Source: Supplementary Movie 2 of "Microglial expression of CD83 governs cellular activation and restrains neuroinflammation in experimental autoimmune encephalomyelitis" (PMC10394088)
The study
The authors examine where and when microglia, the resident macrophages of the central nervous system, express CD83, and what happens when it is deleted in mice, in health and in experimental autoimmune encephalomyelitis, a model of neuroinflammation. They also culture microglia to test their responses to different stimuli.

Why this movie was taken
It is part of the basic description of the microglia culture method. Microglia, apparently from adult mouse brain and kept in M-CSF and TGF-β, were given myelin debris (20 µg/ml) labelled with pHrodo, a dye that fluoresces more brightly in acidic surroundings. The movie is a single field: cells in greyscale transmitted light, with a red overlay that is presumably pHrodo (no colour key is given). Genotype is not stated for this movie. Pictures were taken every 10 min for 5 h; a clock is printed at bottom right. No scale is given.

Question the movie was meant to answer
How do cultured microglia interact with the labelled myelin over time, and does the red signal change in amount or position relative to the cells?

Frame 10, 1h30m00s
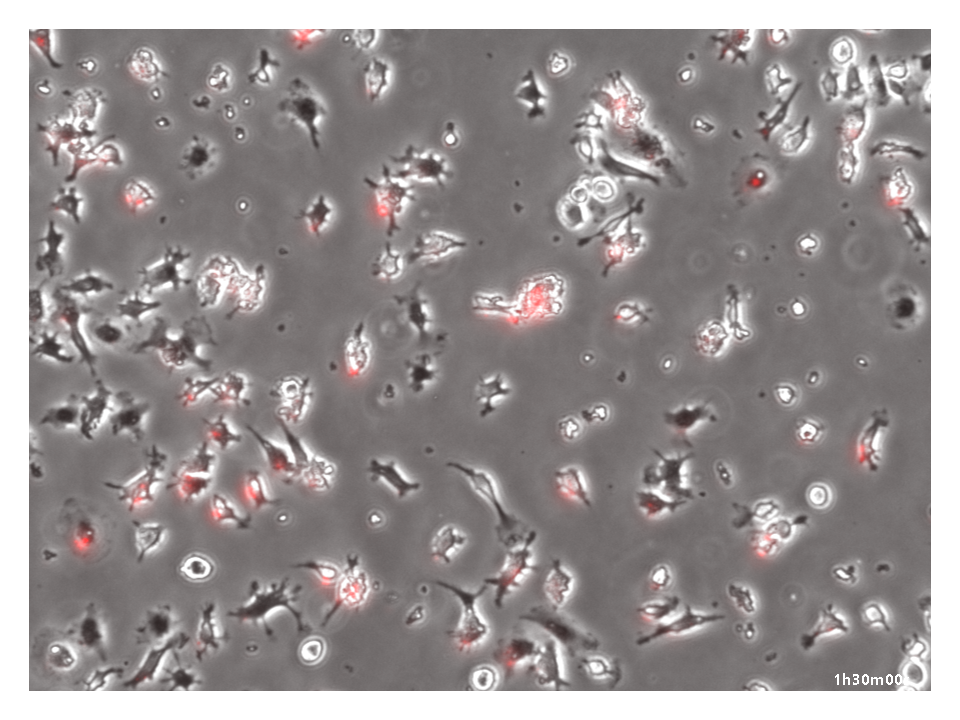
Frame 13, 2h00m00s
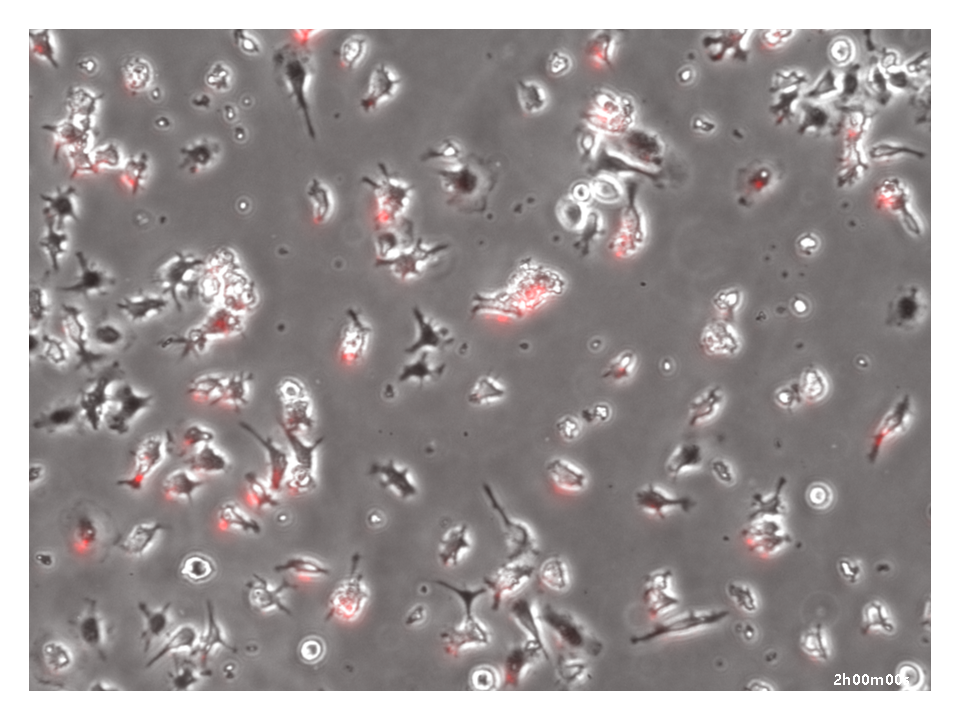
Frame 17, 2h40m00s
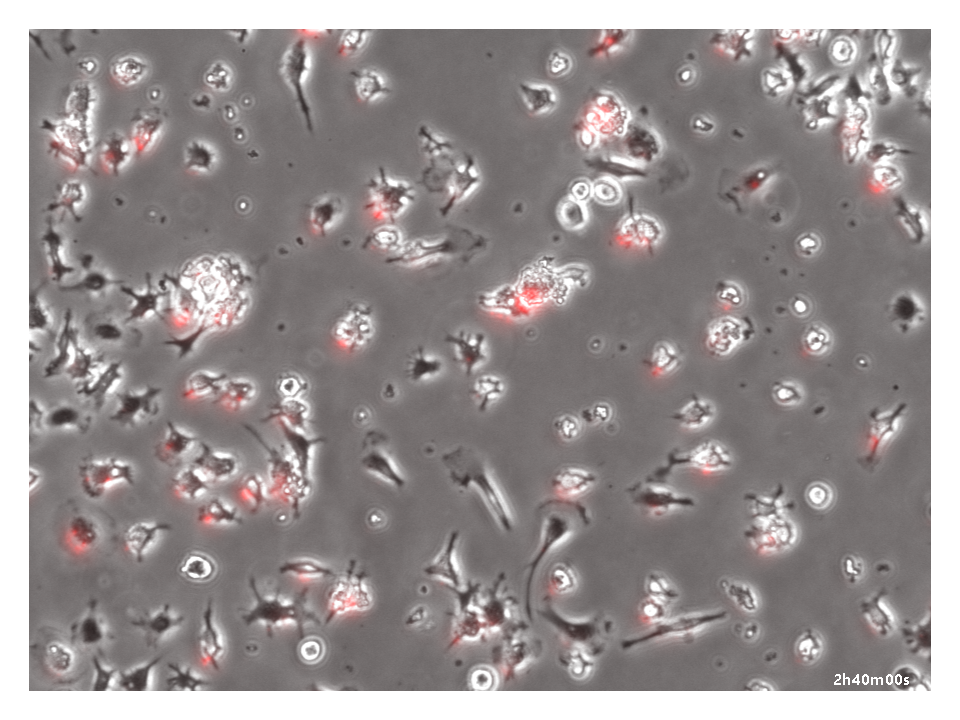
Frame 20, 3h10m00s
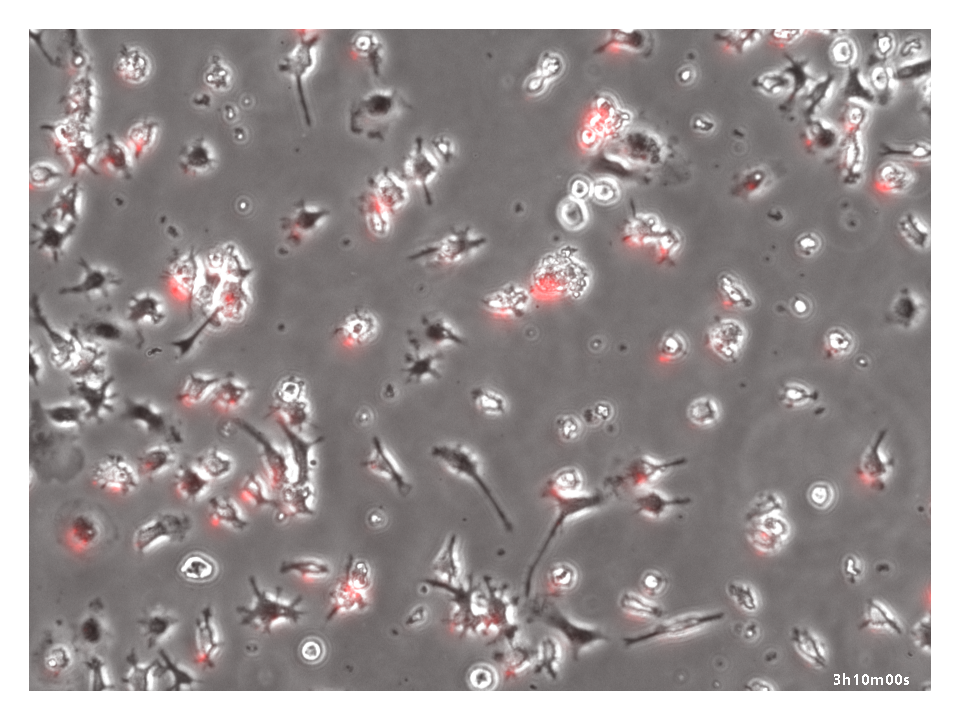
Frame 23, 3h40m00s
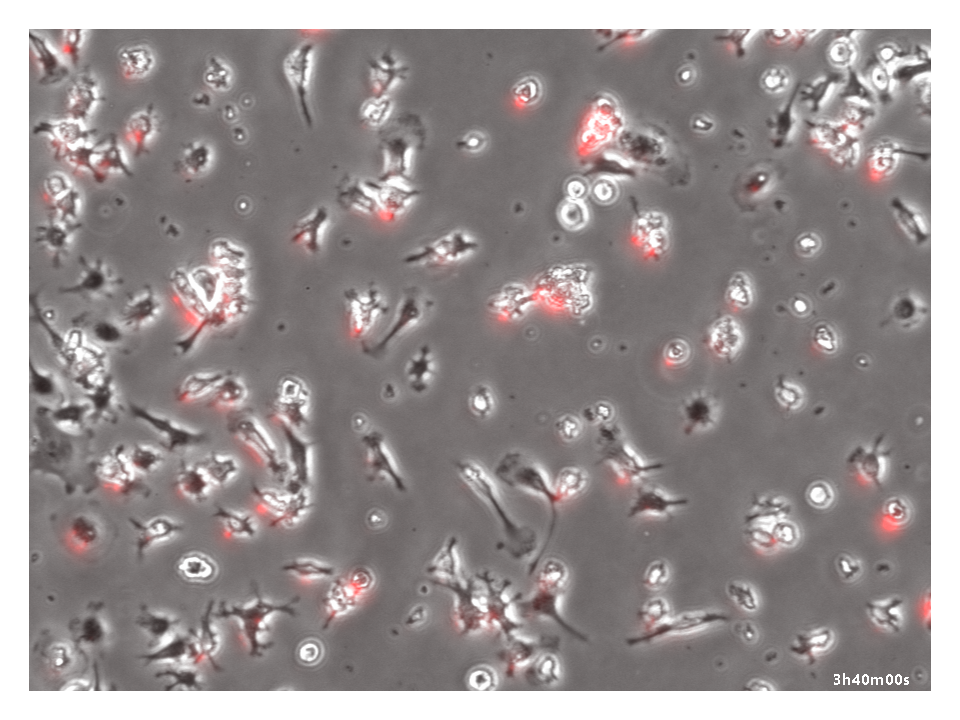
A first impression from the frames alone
Two large debris-rich masses diverge: one stalls while the other keeps acidifying. Seen: signal of the central aggregate changes little after about 1h20 despite repeated visits by a labelled cell, while the upper cluster rises several-fold and is strongly fluorescent throughout at the end. Known: pHrodo reports acidification, not amount of myelin. Inference: the upper mass may be enclosed in cells or in a sealed acidic zone, whereas the central one is mostly exposed at neutral pH. The masses may also differ in composition: one could be mainly loaded cells and the other mainly free debris.

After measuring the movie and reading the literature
One myelin clump gets eaten, another barely does
In one dish, one small clump of dye-labelled myelin lost its grainy look while the group of cells touching it turned bright with acid signal, whereas one larger clump lit up early on one side and then changed little over hours.

Cultured microglia were given myelin carrying a dye that brightens in acid. The first reader saw two debris-rich masses part ways. In this field they do: of two masses followed, one gains 7.5-fold in red from about 1h20-1h40 to the end and the other 1.15-fold. Leaving out clipped and white pixels, the figures are 3.3 and 1.1, so the direction is firm and the size is not. Drift is nil after frame 2. Red blurs and slides down-left with time, so its fine position should not be trusted.

What cannot be tested comes first. There is no membrane label, no pH-independent dye, no depth, and no second movie with myelin. Whether the bright signal lies inside cells is therefore inference.

The images suggest a plain reason. The upper mass begins as a colourless granular ball. At about 1 h a faintly red cell touches it, the ball reaches a short column of about three unlabelled cells, and the red cell leaves. During the steepest rise the ring around the mass is almost dark, so the signal was not brought in by labelled arrivals. By eye the granules vanish and three or four smooth bright bodies remain. My texture measure did not confirm the loss, being swamped by halos and focus. Each body would hold about 36-48k of red, a level reached by only 9 of 60 red objects in the field. If they are cells, they are unusually full ones.

The central clump starts 2.5 times larger in area. Cells attach within the first half hour, when its red jumps. Afterwards red covers less than half of it and granules persist. Unswallowed myelin at neutral pH is the simplest account; full cells, different composition or sealed acidic pockets remain possible. Whole-field red also flattens after about 3h40, so a late plateau is not special to this clump.

So the reader's contrast is right, and enclosure of the upper mass is favoured but unproven. The paper uses the movie only to show active uptake and plots percent positive cells at 90 min; its Fig. 5 gives a Ccl2 response to myelin. The nearest paper opened reports bulk pHrodo-myelin kinetics, and digestion of oversized aggregates outside microglia is known for amyloid. What is left as new is small: two clump histories in one dish, and one apparent hand-over of a ball between cells.

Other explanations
1. Acidic pockets sealed against extracellular debris (digestive exophagy): could explain one-sided red in the central clump and is not excluded; less needed for the upper one, where granules vanish. About 12%.
2. Different composition of the clumps, for example dead cells in the central one: untestable here. About 8%.
3. Filled-up phagocytes at the central clump as the main cause: fits the early plateau; the whole-field red also flattens after about 3h40, so late flattening is not specific. About 6%.
4. Display, clipping or focus: the fold change falls from 7.5 to 3.3 when clipped and white pixels are left out, but the central value stays at 1.1. About 6% as the whole explanation.
5. Labelled cells arriving over time: ring almost dark in frames 19-26. About 3%. A labelled cell does pass near the north side in frames 27-31 (ring 4-16k), after the rise was complete.

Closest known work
Nearest opened: PMC4108133. Same: pHrodo-myelin signal rising with uptake; THP-1 cells plateau at about 24 h, human microglia almost linear to 72 h. Differs: population flow cytometry, no clumps, hours to days. Left as new: only two contrasting clump histories in one field.
PMC12997214 (opened): microglia partly digest oversized amyloid aggregates in sealed acidic regions; not myelin.
PMC13111440 (opened): finite phagocytic capacity of macrophages; opsonized cells.
PMC10820749 (opened): retinal glia pass cargo to neighbours and microglia; different tissue and cargo.
PMC13277444 (opened): myelin uptake at fixed times; no match for clumps.
PMC4878183, PMC4813320 (abstracts only): macrophage exophagy of fat cells and aggregated LDL.

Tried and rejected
Texture as a proxy for debris (DoG area, dark-minima count) gave no consistent fall in the upper mass, so it does not support granule loss. First area segmentation failed by merging with the field edge; repeated in local boxes. Upper area does not shrink overall (941 px early, 1,360-1,900 px in frames 24-31) because the late object includes cells. My earlier statement that the round bodies match other bright objects was too generous. My earlier statement that clipping must understate the contrast is weakened by the 3.3x unclipped value. A lower-right mass proved mostly cells and could not serve as a replicate.

